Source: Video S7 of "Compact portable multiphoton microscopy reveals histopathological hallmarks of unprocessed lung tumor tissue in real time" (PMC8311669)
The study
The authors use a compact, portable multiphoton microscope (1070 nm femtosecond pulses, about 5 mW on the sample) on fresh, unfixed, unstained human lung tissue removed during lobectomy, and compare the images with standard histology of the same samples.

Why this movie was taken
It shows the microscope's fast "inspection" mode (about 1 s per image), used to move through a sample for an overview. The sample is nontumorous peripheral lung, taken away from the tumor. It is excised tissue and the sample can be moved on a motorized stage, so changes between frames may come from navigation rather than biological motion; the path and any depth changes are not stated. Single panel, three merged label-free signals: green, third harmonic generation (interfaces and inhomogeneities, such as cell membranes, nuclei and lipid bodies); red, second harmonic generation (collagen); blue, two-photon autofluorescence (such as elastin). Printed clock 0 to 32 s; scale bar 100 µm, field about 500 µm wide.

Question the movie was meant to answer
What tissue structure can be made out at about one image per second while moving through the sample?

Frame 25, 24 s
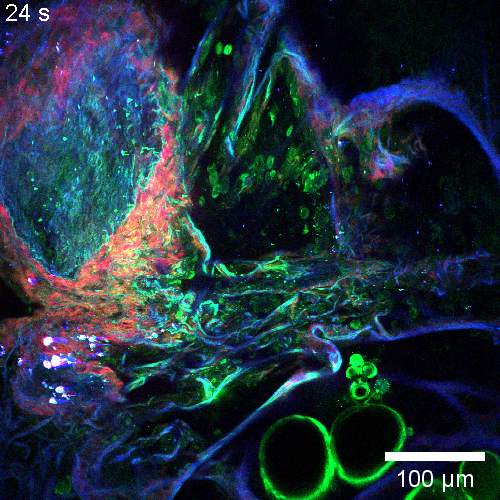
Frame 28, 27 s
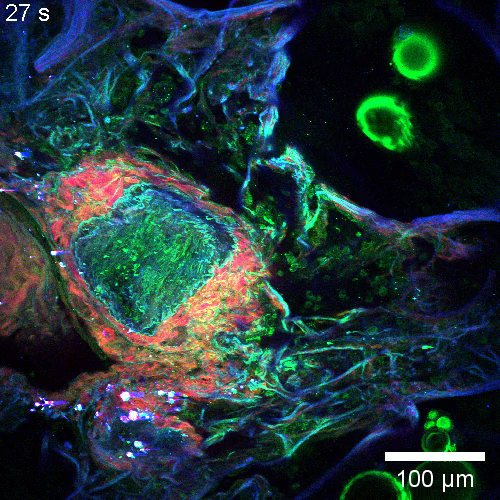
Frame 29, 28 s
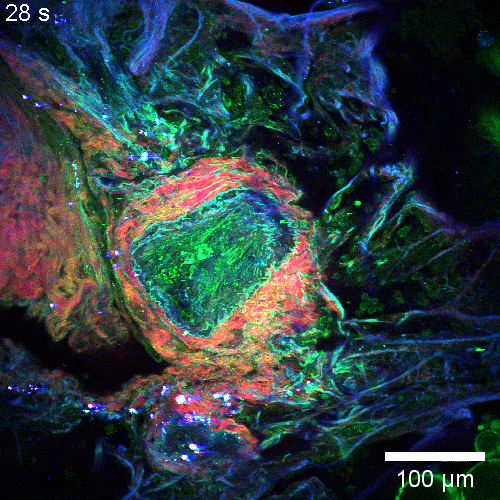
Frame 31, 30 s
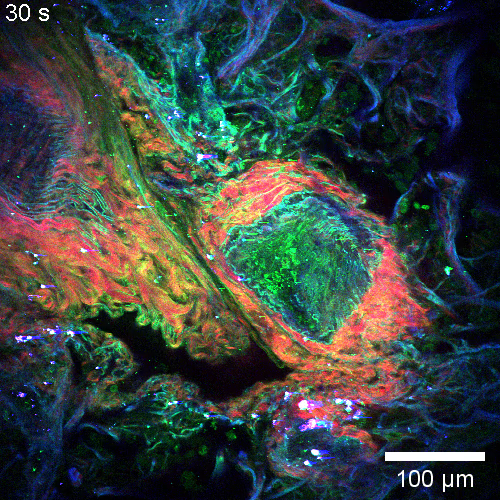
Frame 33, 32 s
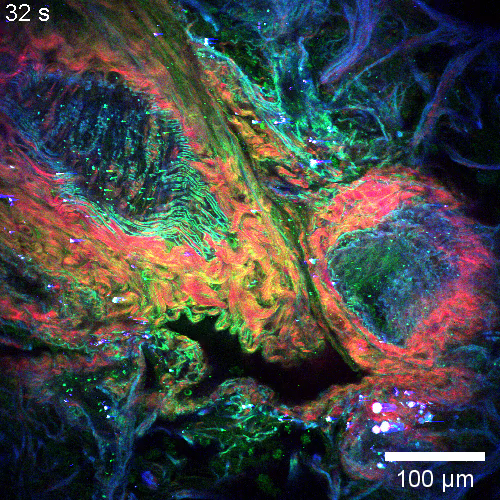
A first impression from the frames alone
The paired bodies have different internal architecture, a possible label-free cue to artery versus airway. Seen: the first core has a crenated, nearly closed autofluorescent border and a finely granular third harmonic interior; along part of its edge two borders enclose a thin collagen-poor zone. The second has a darker core with steep strands and many closely stacked wavy lines along one side. Established: arteries and airways run together, and an unpressurised artery can have a folded elastic lamina. Inference: the first may be a small muscular artery, with packed luminal cells or grazed muscle; the second may be another wall with layered muscle or elastic tissue. The reverse is possible: a collapsed bronchiole cut through folded epithelium could also give a granular core. The contrast is more informative than either body alone.

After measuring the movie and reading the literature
Two vessel-like walls in lung, cut differently
In one pair of neighbouring round structures in unstained human lung the interiors differ; one has the layered artery wall the paper already matched to stained sections, the other is unidentified (perhaps artery wall cut at a slant), and nothing tested shows an airway.

What cannot be tested comes first. There is one pair of bodies, no depth series and no histology of this site, so no identity here is proven. Both bodies are visible together only in frames 31-33.

The interiors do differ. Edge dimming first had to be removed: 217 tracked tissue patches outside the right body show green falling to 0.51-0.69 of centre at the sides and blue to 0.82. That accounts for most of the right body's drift in brightness and colour as it crosses the field. After correction its core green is 129-180 in seven frames and the left body's is 80-96 in three; autofluorescence is similar. The difference is thus mainly in third harmonic signal, about 1.6-fold in frame 33 rather than the raw twofold.

The right body has, over part of its edge, an arterial layout: collagen, a crenated elastin-like border, a dark collagen-poor gap and a second folded border. The gap was resolved on the upper right in 3 of 4 profiled frames; the lower sectors show one border. The paper's Fig. 2E,F labels this order in an artery beside an elastin stain and calls arteries easy to recognise. A small muscular artery is the likely reading.

The left body has a dark core with strands and puncta, edged by stacked wavy lines. Third harmonic and autofluorescence vary together there (r = 0.70-0.75) and collagen does not follow, so the lines are elastin-like. By eye the core resembles the paper's arterial muscle and the lines its folded lamina. But the double-border test failed in all 8 sector profiles. Artery wall cut at a grazing angle remains my best guess at even odds; the cutting angle itself is untested.

An airway is not shown. Bronchus wall in this paper has thick green epithelium over tangled elastin, which neither body has. No bronchiole is shown, in Figs 2-4 or the movies viewed, so a small airway is not excluded. Video S8 has one similar vessel-like wall, but the paired contrast was seen in 0 of 5 other movies.

Other results weaken the first reader's texture cue: the left body's strand order halves between adjacent frames, stage motion shears the images, and puncta counts vary within each body.

So the architectural difference is confirmed for this one pair, the artery reading of one body is supported, and the artery-airway cue is not. Serial depth and same-site muscle, endothelial and epithelial stains would decide it.

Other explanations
1) Body 1 artery, body 2 airway wall: about 22%. For: arteries and airways run together (established); dark strands could be airway muscle; body 2 lacks a double border. Against: no dense green epithelium as in Fig. 4A,B or S4, and ordered parallel elastin rather than the bronchus tangle. No bronchiole is available for comparison, so not excluded.
2) Body 2 a vein or a larger artery with several elastic layers: about 15%. For: many stacked lines, no double border. Against: small for an elastic artery (established).
3) Body 1 a collapsed bronchiole: about 8%. For: granular green core, and single border over half its edge. Against: folded double border elsewhere, no epithelium-like layer.
4) Difference only imaging artefact: about 3%. For: green falls to 0.51-0.69 at the field edges, and strand order is unstable. Against: corrected green ranges do not overlap, and the stacked lines remain in frames 31-33.
The black slit with scalloped green lining below the pair (frames 30-33) could be airway, vein or lymphatic; not identified.

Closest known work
Nearest: PMC8311669 (source; passages and Figs 2-4 opened): same signals and arterial layers, with histology. What is left as new is only that one adjacent pair differs in THG core brightness and elastin-like line stacking, cause unknown. PMC4455323 (passages opened): SHG of human lung naming muscular arteries and small airways as collagen sources; no THG found in the passages read. It cites Abraham et al. 2011 (airway multiphoton imaging), not opened. Jain et al., cited in the source as identifying bronchi and blood vessels by SHG/2PEF, was not found in the search and not opened, so prior artery-airway cues may exist. PMC3554626 (passages): autofluorescent internal elastic lamina, folded areas excluded; other organs. PMC12428398 (passages): longitudinal folds of that lamina in mammary arteries; review. PMC12392685 (passages): elastin/collagen autofluorescence in lung cancer; no such cue in the passages read.

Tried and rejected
Strand coherence: rejected, unstable (0.51 then 0.25) and motion-sheared. Puncta density: rejected, varies within a body (11.1 to 4.1 in body 1; 4.1 to 7.5 per 1000 px in body 2). Single line period: rejected, windows disagree. Raw twofold brightness: reduced to about 1.6-fold in frame 33 after field-gain correction. Double border as a shared artery sign: failed on body 2, 8 of 8 sectors. S4 gland control: passed but weak. S8 dark puncta-bearing patches had contrast 0.34-0.46, near body 2, but are unlabelled and uncorrected. First registration run failed and was redone. Depth cannot be separated from cutting angle.

